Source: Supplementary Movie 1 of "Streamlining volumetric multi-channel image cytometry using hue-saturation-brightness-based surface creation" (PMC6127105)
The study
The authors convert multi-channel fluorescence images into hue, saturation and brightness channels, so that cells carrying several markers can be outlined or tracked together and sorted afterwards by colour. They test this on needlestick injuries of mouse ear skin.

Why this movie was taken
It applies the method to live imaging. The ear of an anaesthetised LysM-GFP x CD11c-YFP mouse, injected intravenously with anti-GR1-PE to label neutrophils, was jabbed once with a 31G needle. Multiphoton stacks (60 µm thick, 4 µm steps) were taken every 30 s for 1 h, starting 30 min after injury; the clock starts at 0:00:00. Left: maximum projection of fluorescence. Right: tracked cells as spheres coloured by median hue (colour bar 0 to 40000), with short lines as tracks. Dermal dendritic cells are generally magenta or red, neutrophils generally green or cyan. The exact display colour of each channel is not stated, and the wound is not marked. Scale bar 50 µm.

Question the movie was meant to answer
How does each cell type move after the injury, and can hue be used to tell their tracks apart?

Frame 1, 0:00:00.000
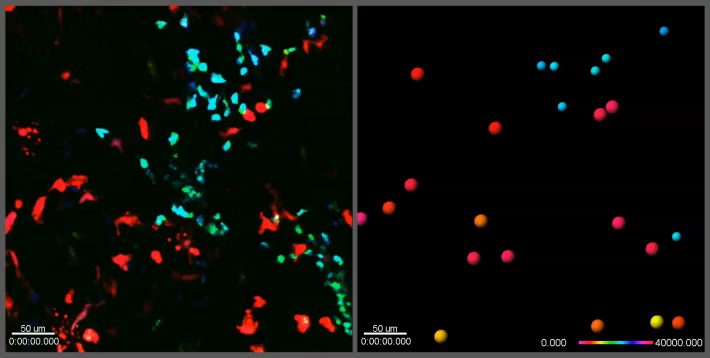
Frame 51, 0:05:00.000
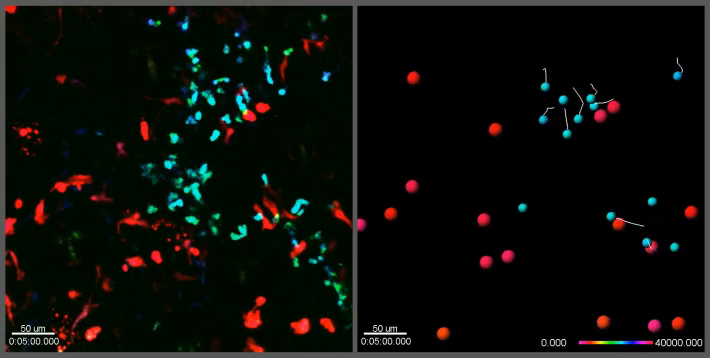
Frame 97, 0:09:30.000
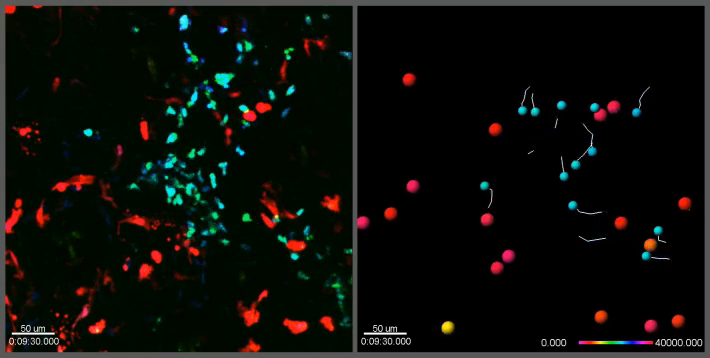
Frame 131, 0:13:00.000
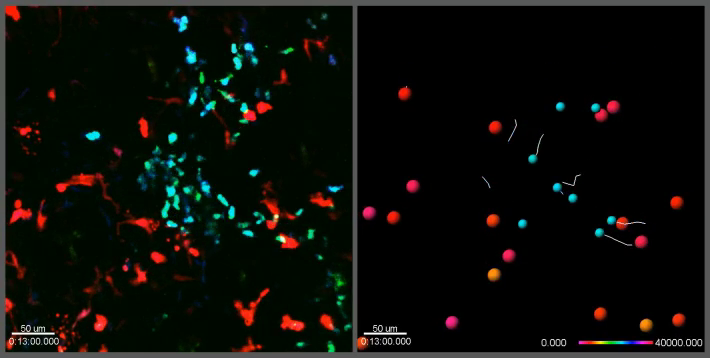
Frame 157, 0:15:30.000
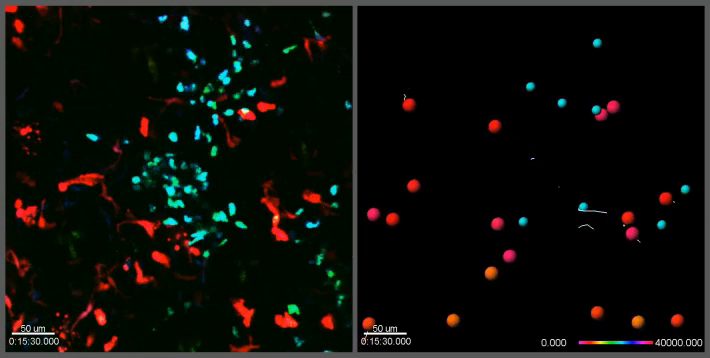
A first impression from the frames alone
A flank dendritic cell crawls to the cluster, turns along its margin and ends curved beside the fragments. Seen: sampled positions join into a bent path of roughly 100 µm over the hour. The cell creeps clusterward until about 0:30, pauses where neutrophils gather on it, then moves along the margin toward the lower edge. At about 0:54-0:57:30 it is C-shaped with neutrophils close by. My notes described only short stretches and did not join them. Inference: its late target may be the fragments (dead dendritic cell material or damaged matrix) rather than the neutrophil core, or the crowded core may deflect it. Identity across the 0:15 and 0:45 discontinuities is likely but not certain.

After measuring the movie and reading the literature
One dendritic cell crawls to cluster, then turns
One skin dendritic cell crawled about 120 µm to the edge of a neutrophil cluster after a needle jab, then turned and moved along the edge to stop beside immobile bright specks, but why it turned could not be shown.

The first reader joined short stretches into one journey: a dendritic cell on the right flank crawls to the neutrophil cluster, turns along its edge and ends curved beside CD11c-bright specks. The journey is real, for this one cell of 24 tracked. Its cause is untested: the needed 3D data, repeat injuries and neutrophil depletion are not available here.

The cell barely moves for 10 min, then crawls at about 4 µm/min within 4-7 degrees of the cluster centre. It comes within about 50 µm near 36 min, slows, then travels almost at right angles to the cluster and stops about 28 µm from the centre of the specks. Net travel is 123 µm.

Identity was the main worry, because it touches a neighbour at 15-16 min and a simple tracker swaps them. The montage shows the two separating, and linked author spheres make one hour-long track. The authors' track in Supplementary Fig. 2 has the same bend. The two image jumps fit unrecorded gaps of about 2.5 and 3.5 min.

Details need correcting. The slowing comes at 35-39 min, not 30, and neutrophil contact predicts speed poorly. The C shape is genuine, but its hollow holds neutrophils only until 54 min.

Was it heading for the specks? CD11c signal near them rises from 0 to 16%. But the late heading misses them by 31 degrees, and other dendritic cells point equally well at specks and core. Dendritic cells already favoured that side. Specks and core lie only 39-66 µm apart, so the movie can hardly separate them.

Did the core turn it away? All five tracks that came near stopped 35-74 µm from its centre, though one was still arriving; only this one turned along the edge toward the specks. The paper reports dendritic cells and macrophages at the periphery at 180 min. Against this, late CD11c signal 15-30 µm from the core centre reaches 4.3%, the same as farther out. Crowding is therefore a leading guess, about 40%, not a finding. A chance or fibre-guided turn is nearly as likely, since other tracks also turn.

What remains is ordinary: 19 of 24 dendritic-cell tracks end closer to the injury region, and such cells are known crawlers at 3.7 µm/min. The source already plots this path; only its timed description is added.

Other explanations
Alternatives for the turn:

1. Ordinary crawling with a chance or fibre-guided turn (about 30%). For: a 71 deg change between halves is not exceptional; other tracks of at least 60 points turn 2-153 deg, though the two larger turns belong to cells with small net movement. Against: only that the turn coincides with the rim. Collagen is not visible.

2. Attraction to the fragments or the damage they mark (about 22%).
- For: red within 30 µm of the fragments rises from 0 to 16%; heading at 27-35 min is 7 deg from them; the cell ends beside them.
- Against: after 35 min the heading misses by 31 deg, and by 44-83 deg from 39 min. Excluding this cell, late DC steps point equally well at fragments (mean cosine 0.56) and core (0.49), difference CI -0.03 to 0.20, and the convergence point is not localised. Of the 4 other tracks near the core, two (12 and 14) ended farther from the fragments than at their closest approach, and 14 ended farther than it started. DCs were commoner on that side from the start (10% red in the 225 deg sector). A speck patch at far left drew no neutrophils and almost no DCs, but may not be comparable.

3. Following shifting neutrophils (about 7%). For: neutrophils cover 42% of fragment pixels at 45-50 min and heading at 27-35 min is 30-43 deg from their local centroid. Against: 69-140 deg afterwards.

4. Two cells wrongly joined (about 1%): checks.

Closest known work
PMC6127105 (opened; source) is nearest: it plots this very track (Supplementary Fig. 2) and reports DCs/macrophages at the injury periphery. New here is only the timed description: approach, slowing, turn, curved ending and neighbours.

PMC4363629 (opened, DC section): CD11c-YFP cells migrate toward Yersinia-carrying flea bites, variably toward blocked bites and not uninfected bites; its earlier work found no DC recruitment after needle inoculation. Same kind of tracking, different trigger, no margin turn.

PMC2583051 (opened by keyword): dermal DCs crawl at 3.7 µm/min in ear skin, with displacement reduced by pertussis toxin. Its DCs 50-200 µm from an injection site showed no migratory change under control conditions, which differs from the inward drift here.

PMC3280984 (opened by keyword): neutrophils and DCs converge at needle or sand fly inoculation sites; no single-cell path in the passages read.

PMC7660907 (opened by keyword): macrophage-neutrophil imaging at sand fly bites; nothing matching in the passages read.

PMC8648768 (search listing only): cites macrophage cloaking of microlesions, a lead for curving round debris, not tested.

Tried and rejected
Automatic overlap tracking swapped cells at the 15-16 min touch and was discarded. Drift was rejected: static structures move only about 1-3 px over the hour, though some registration fits failed where signal was faint or cells moved through. Contact as cause of the pause: not supported (r = -0.22). Fragment-directed rather than core-directed DC convergence: not distinguishable. Lasting exclusion of DCs from the core: came out against, since late red density at 15-30 µm matches the surroundings; I lowered that explanation from 60% to 40%. C shape formed round neutrophils: true only until 54 min. Spillover subtraction hiding red within green: not fully excluded, but doubly bright pixels persist throughout.

